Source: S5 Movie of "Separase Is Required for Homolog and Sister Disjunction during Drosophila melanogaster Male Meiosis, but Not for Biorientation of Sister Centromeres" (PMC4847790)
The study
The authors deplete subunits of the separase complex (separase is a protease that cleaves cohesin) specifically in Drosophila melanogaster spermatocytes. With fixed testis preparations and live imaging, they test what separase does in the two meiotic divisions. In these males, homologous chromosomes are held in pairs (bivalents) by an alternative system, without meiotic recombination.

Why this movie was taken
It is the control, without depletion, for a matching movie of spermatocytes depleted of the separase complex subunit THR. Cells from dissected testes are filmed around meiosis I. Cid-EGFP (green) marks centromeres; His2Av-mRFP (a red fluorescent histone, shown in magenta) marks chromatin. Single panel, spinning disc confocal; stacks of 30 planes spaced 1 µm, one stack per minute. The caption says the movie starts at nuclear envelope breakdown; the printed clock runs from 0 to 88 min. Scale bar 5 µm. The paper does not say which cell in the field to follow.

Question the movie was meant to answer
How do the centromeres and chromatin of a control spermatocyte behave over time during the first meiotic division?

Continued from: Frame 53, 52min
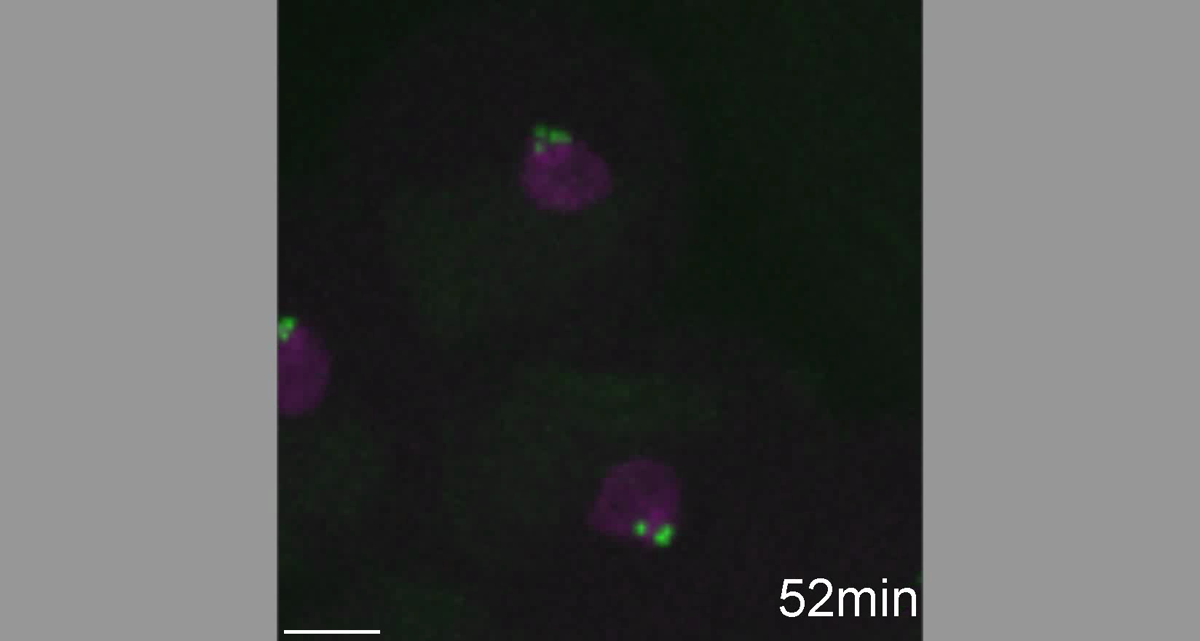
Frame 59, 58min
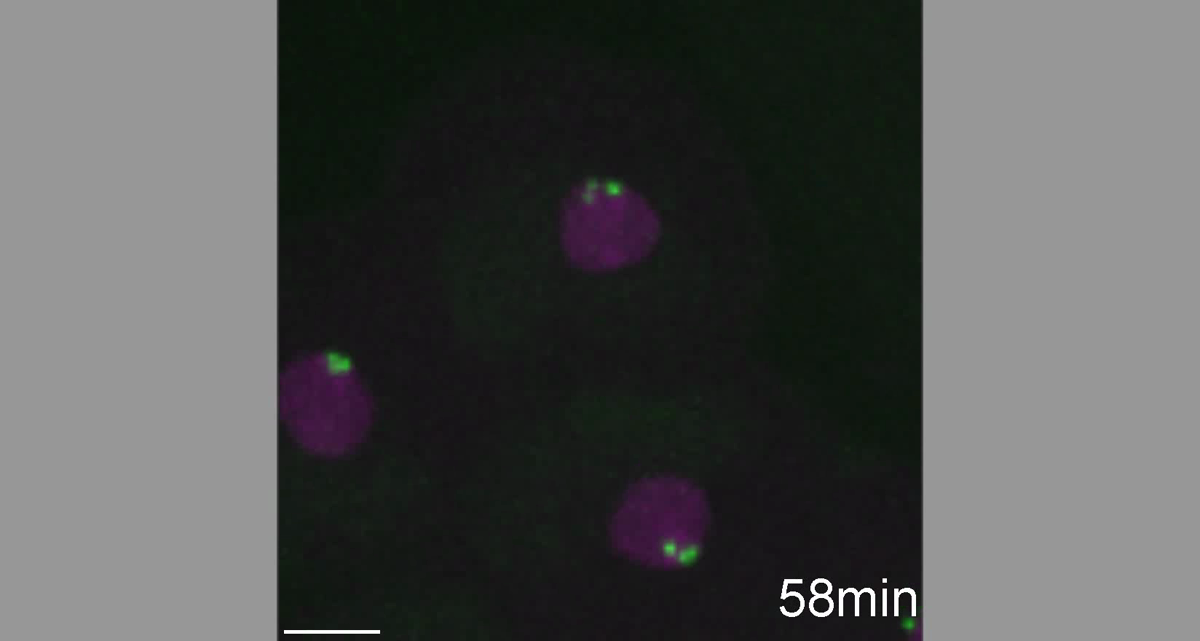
The secondary spermatocytes remain in interkinesis, and their nuclei round up, begin to swell and regain His2Av, while the centromeres stay grouped on the side facing the old poles. The tapered His2Av masses of 52 min become smooth, nearly circular nuclei that widen from about 4.4 to 4.9 µm. Their His2Av signal also rises by about a fifth, against a steady background, reversing the dimming of telophase. Swelling alone would dilute the label, so the nuclei are probably importing histone through re-formed envelopes, though the envelope remains unlabelled. Centromeres that protruded beyond the chromatin now lie at or just inside its edge.

Most of the displacement is shared by the neighbouring nucleus and is therefore drift, but the two daughter nuclei still come about 2 µm closer, to roughly 16 µm, so re-centring continues slowly. The presumed mitochondria become more diffuse, with no new spindle-like arrangement.

About three or four Cid-EGFP foci resolve in each nucleus. Their spacing flickers from minute to minute without lasting doubling, so sister centromeres apparently remain joined. Nothing yet indicates chromosome recondensation or entry into meiosis II.

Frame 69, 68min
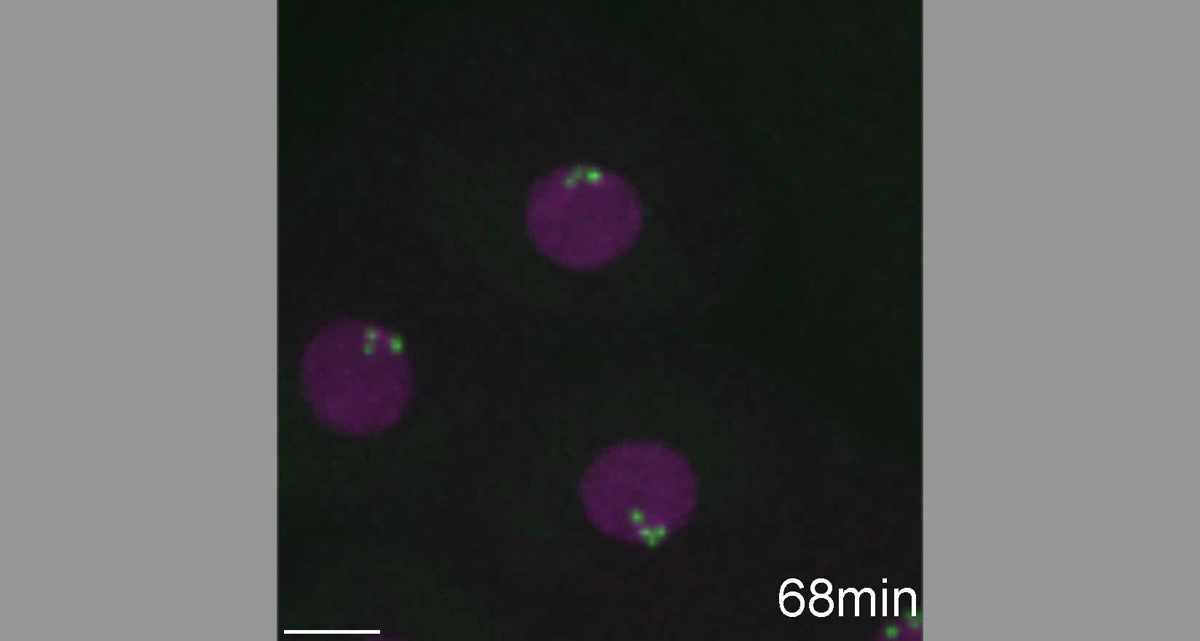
The secondary spermatocytes are still in interkinesis, and their nuclei keep swelling, most likely because re-formed envelopes import protein and water while the chromatin decondenses. Both daughter nuclei grow steadily from about 4.9 to 5.7 µm across, roughly 1.5-fold in volume if they are spherical. His2Av stays evenly spread within smooth outlines and becomes about a fifth brighter, so the larger nuclei hold more labelled histone, as import predicts. The neighbouring nucleus enlarges in parallel, as expected for cells of similar stage. The daughter nuclei come closest at 64–66 min, about 14.3 µm apart, and then stop approaching, so re-centring is finished.

The centromeres keep facing the old poles, but their clusters loosen: one focus in the lower nucleus lies inward from the rest, and the neighbour's foci spread apart. Expansion of the nucleus and relaxed tethering could both contribute. Four foci resolve in the lower nucleus and about three in the upper, so this loosening separates different chromosomes' centromeres, not sisters. No chromosome recondensation is visible yet.

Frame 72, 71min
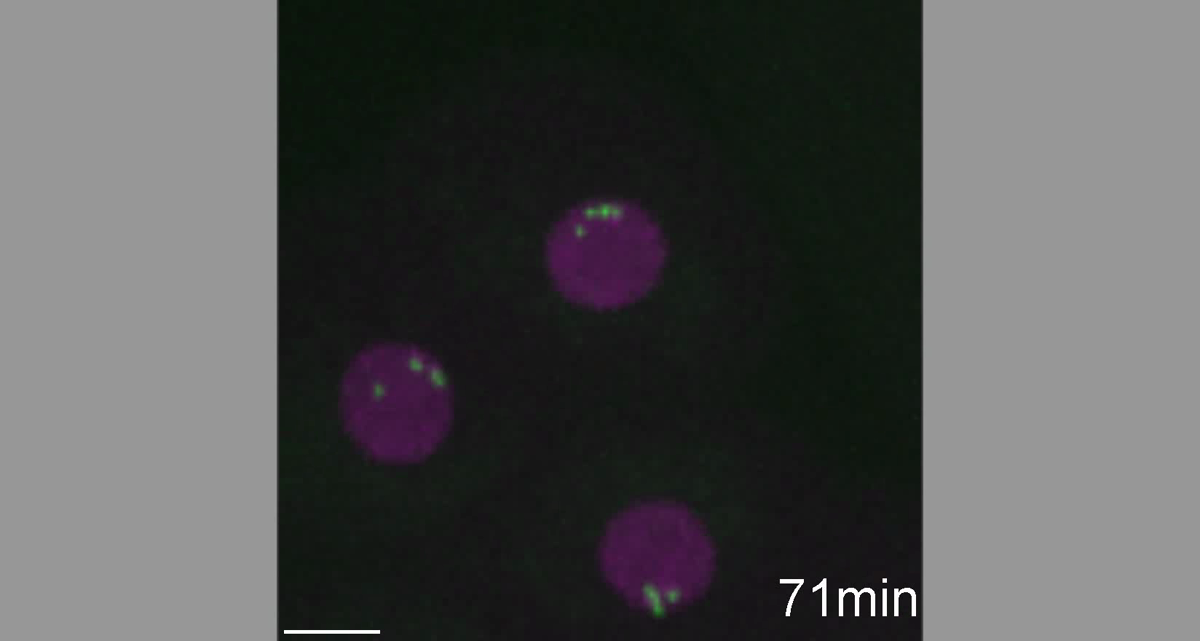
The secondary spermatocytes remain in interkinesis. Their nuclei keep swelling at an unchanged pace, from about 5.7 to 5.9 µm across, while His2Av brightness has stopped rising. Import therefore seems to continue in step with nuclear volume. The daughter nuclei no longer approach each other: their spacing goes from about 14.7 to 16 µm, mostly after 69 min. Slight movement of the cells could explain the reversal.

Individual centromeres continue to leave the clusters facing the old poles. In the upper nucleus, one focus sits inward from 69 min onward while three line the edge. In the neighbour, one lies about 2 µm from the rest at 71 min, though only in that frame. Chromatin mobility or changing tethers could do this; so could nuclear rotation. The upper nucleus now resolves four Cid-EGFP foci, supporting my view that its earlier three reflected overlap. No nucleus clearly exceeds four, so sister centromeres still appear joined. His2Av stays largely even, without clear recondensation for meiosis II.

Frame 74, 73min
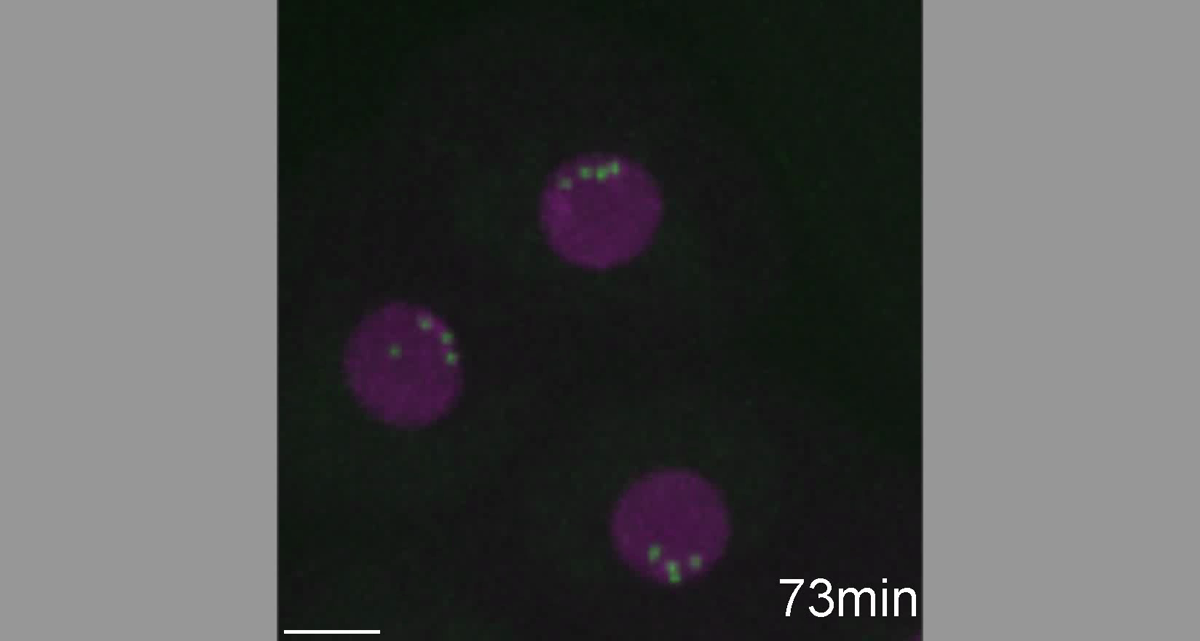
The secondary spermatocytes are still in interkinesis, and their centromeres now disperse enough for the 4:4 outcome of meiosis I to be read more clearly. Four Cid-EGFP foci resolve in each daughter nucleus, and in the neighbour an elongated focus at the edge becomes two distinct ones. This brings the neighbour from three to four, not beyond, so it most likely separates two chromosomes' centromeres rather than sisters.

The neighbour's inward centromere stays put at 72 and 73 min, so it was not the one-frame event I allowed for at 71 min. The upper nucleus's inward focus instead rejoins the arc near the edge, while the lower cluster widens to about 2 µm, as expected of mobile chromatin with weak tethering, or of slight nuclear rotation.

The daughter nuclei move about 1 µm further apart, to 17 µm, and keep swelling slowly, to about 6 µm across. A slightly denser His2Av patch beside one upper centromere could be early recondensation, but one frame cannot establish that.

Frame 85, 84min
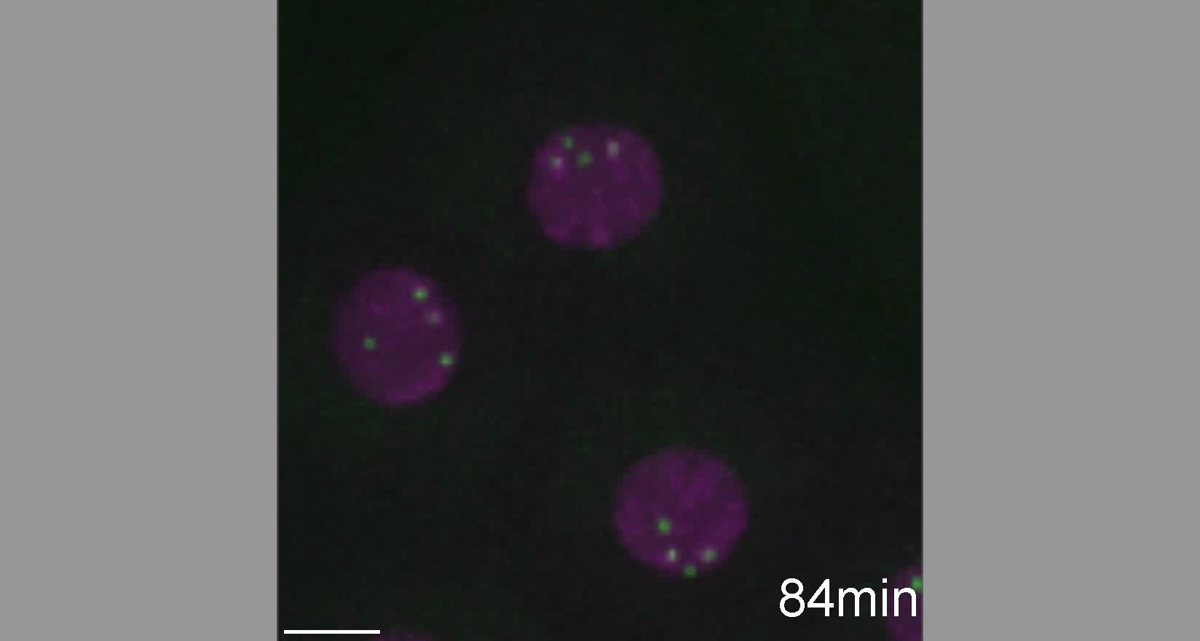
The secondary spermatocytes begin preparing for meiosis II: their chromatin steadily loses its even texture, as expected if chromosomes recondense inside still-intact nuclei. The dense His2Av patch beside one upper centromere, which I doubted at 73 min, persists for several minutes. From about 80 min, brighter chromatin also appears along the nuclear edge away from the centromeres, and by 84 min all three nuclei look mottled. Meanwhile the dimmest parts of each nucleus fade by about a sixth above background, so chromatin is probably being gathered out of the spaces between the patches. Several Cid-EGFP foci now coincide with locally stronger His2Av, perhaps compacting pericentromeric heterochromatin. Smooth, round outlines give no sign of envelope breakdown.

The nuclei also continue their steady growth, from about 6.1 to 6.8 µm across, and the daughter nuclei stand about 18 µm apart from 79 min.

The centromere clusters loosen further. The neighbour's inward centromere nears the others at 80–82 min, then lies over 3 µm from the nearest by 84 min; chromatin mobility or nuclear rotation could explain this. Each nucleus still shows four well-spaced foci, further evidence that sister centromeres stay joined through interkinesis.

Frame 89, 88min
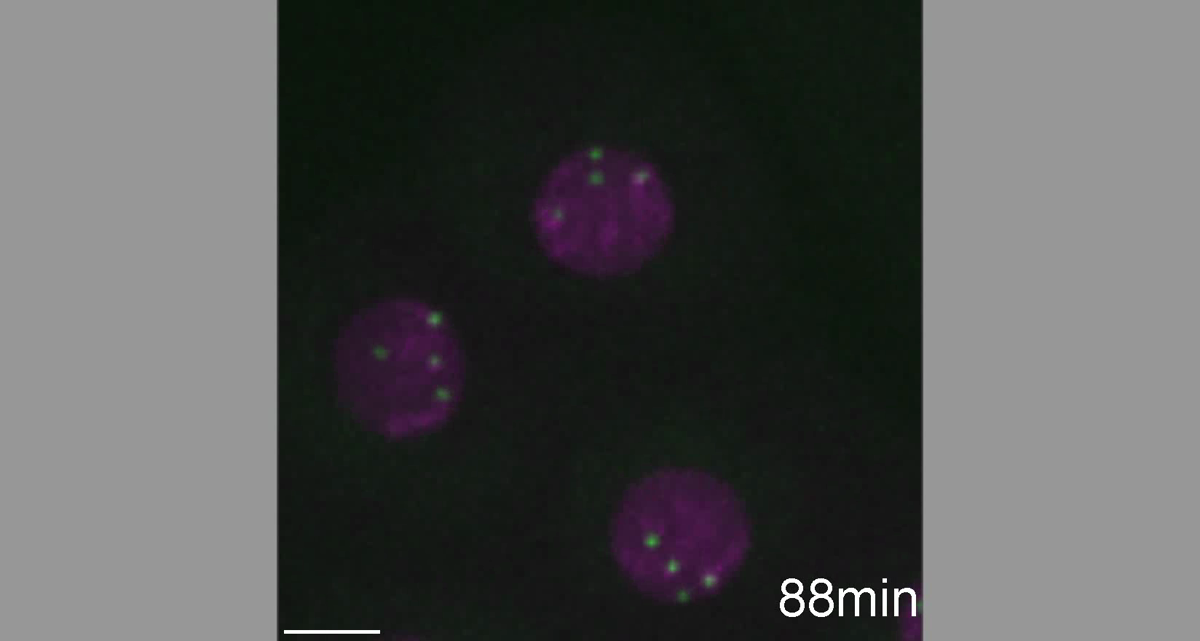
The movie ends with the secondary spermatocytes on the way into meiosis II. The daughter nuclei remain smooth and round, about 6.9 µm across and 17 µm apart, so their envelopes have not visibly broken down.

Recondensation strengthens in all three nuclei. Individual bright patches shift, as when the upper nucleus's edge patches fade and a central streak takes over, but overall contrast keeps rising while the chromatin-poor spaces darken. The dense patch beside one upper centromere moves with it along the edge as the two separate from the other foci, supporting pericentromeric heterochromatin. The neighbour is furthest along: it keeps a dense His2Av arc along one edge, and its overall nuclear signal falls by about a quarter from its level at 80 min. In the study's control film of meiosis II, similar mottling and fading came only a few minutes before nuclear His2Av was lost at envelope breakdown, so the neighbour is probably close to that point.

Its inward centromere comes within about 1.5 µm of another at 85–86 min, then lies nearly 3 µm away at 87 min, while the outermost foci stay near the edge. This favours independent chromosome mobility over simple nuclear rotation.

Each nucleus retains four Cid-EGFP foci. In this control, homologs part at about 27–28 min, yet sister centromeres show no resolvable separation an hour later, as others also find in interkinesis (PMC5957430).

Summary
A primary spermatocyte must separate homologs while keeping sister chromatids together for meiosis II. The alternative conjunction system links homologs; cohesion holds sisters. At 0 min the nucleus contains eight Cid-EGFP foci, one per homolog if sister centromeres are joined. Free His2Av disperses by about 3 min, as expected when the envelope opens. The bivalents are then pulled about unevenly, lie in a column along the presumed spindle from 12 to 16 min, and draw together at 17 min. By 22–23 min centromeres line opposite faces of a compact plate, implying biorientation.

Homologs start parting at 26–27 min and form two chromatin sets by 28 min. One centromere, probably the Y's, lags but rejoins its set by 30 min. The cell begins to furrow at about 36–37 min and is deeply constricted by 42 min, with the sets about 23 µm apart from 39 min. From about 45 min the nuclei move back toward each other until 64–66 min. They round up by 58 min and swell steadily from about 4.4 to 6.9 µm between 52 and 88 min. His2Av brightens until about 68 min, probably by nuclear import, and clustered centromeres disperse. Chromatin becomes increasingly mottled from about 80 min, probably recondensing, but no envelope has broken down for meiosis II by 88 min.

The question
The movie answers its descriptive question clearly for meiosis I. Homologous centromeres biorient (by 22–23 min), lead their chromatin apart (27–29 min) and segregate in an apparent 4:4 pattern. Sister centromeres stay unresolved as pairs: eight foci at the start become four per daughter, seen best at 73–88 min, when the foci are well spaced. Crowding at 32–58 min hides some foci, and separations below resolution would be missed.

It answers only partly beyond that. One cell is followed throughout, with a neighbour in partial support. Neither cohesin nor the conjunction proteins are labelled, and without the depleted movie separase's role cannot be judged. Sister separation in meiosis II is not filmed.

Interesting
First, centromeres stay grouped facing the old poles until about 68 min, then disperse as nuclei swell. This could mean release from a centrosome-linked tether or simple dilution by growth. I am confident of the loosening, not its cause. Labelling centrosomes and envelope, and disrupting microtubules or nuclear import, would separate these.

Second, one chromatin-poor centromere lags at 28–29 min and recovers by 30 min. Its Cid-EGFP is about twice as bright as the others', and high Cid with little His2Av marks the Y in other films (PMC5957430), where sex chromosomes also part slightly late (PMC7529252). The lag is clear; the identity is likely but not proven. Tagging the X and Y and timing their separation in many control cells would test it.

Third, dense His2Av patches appear from about 80 min; individual patches shift and one moves with a centromere, while contrast rises in every nucleus and the neighbour's diffuse signal fades. Heterochromatin may recondense first as nuclei still grow. The study's control film of meiosis II shows the same sequence shortly before envelope breakdown, so I am fairly confident that this is entry into meiosis II. Heterochromatin and condensin markers would show whether the patches become chromosomes.

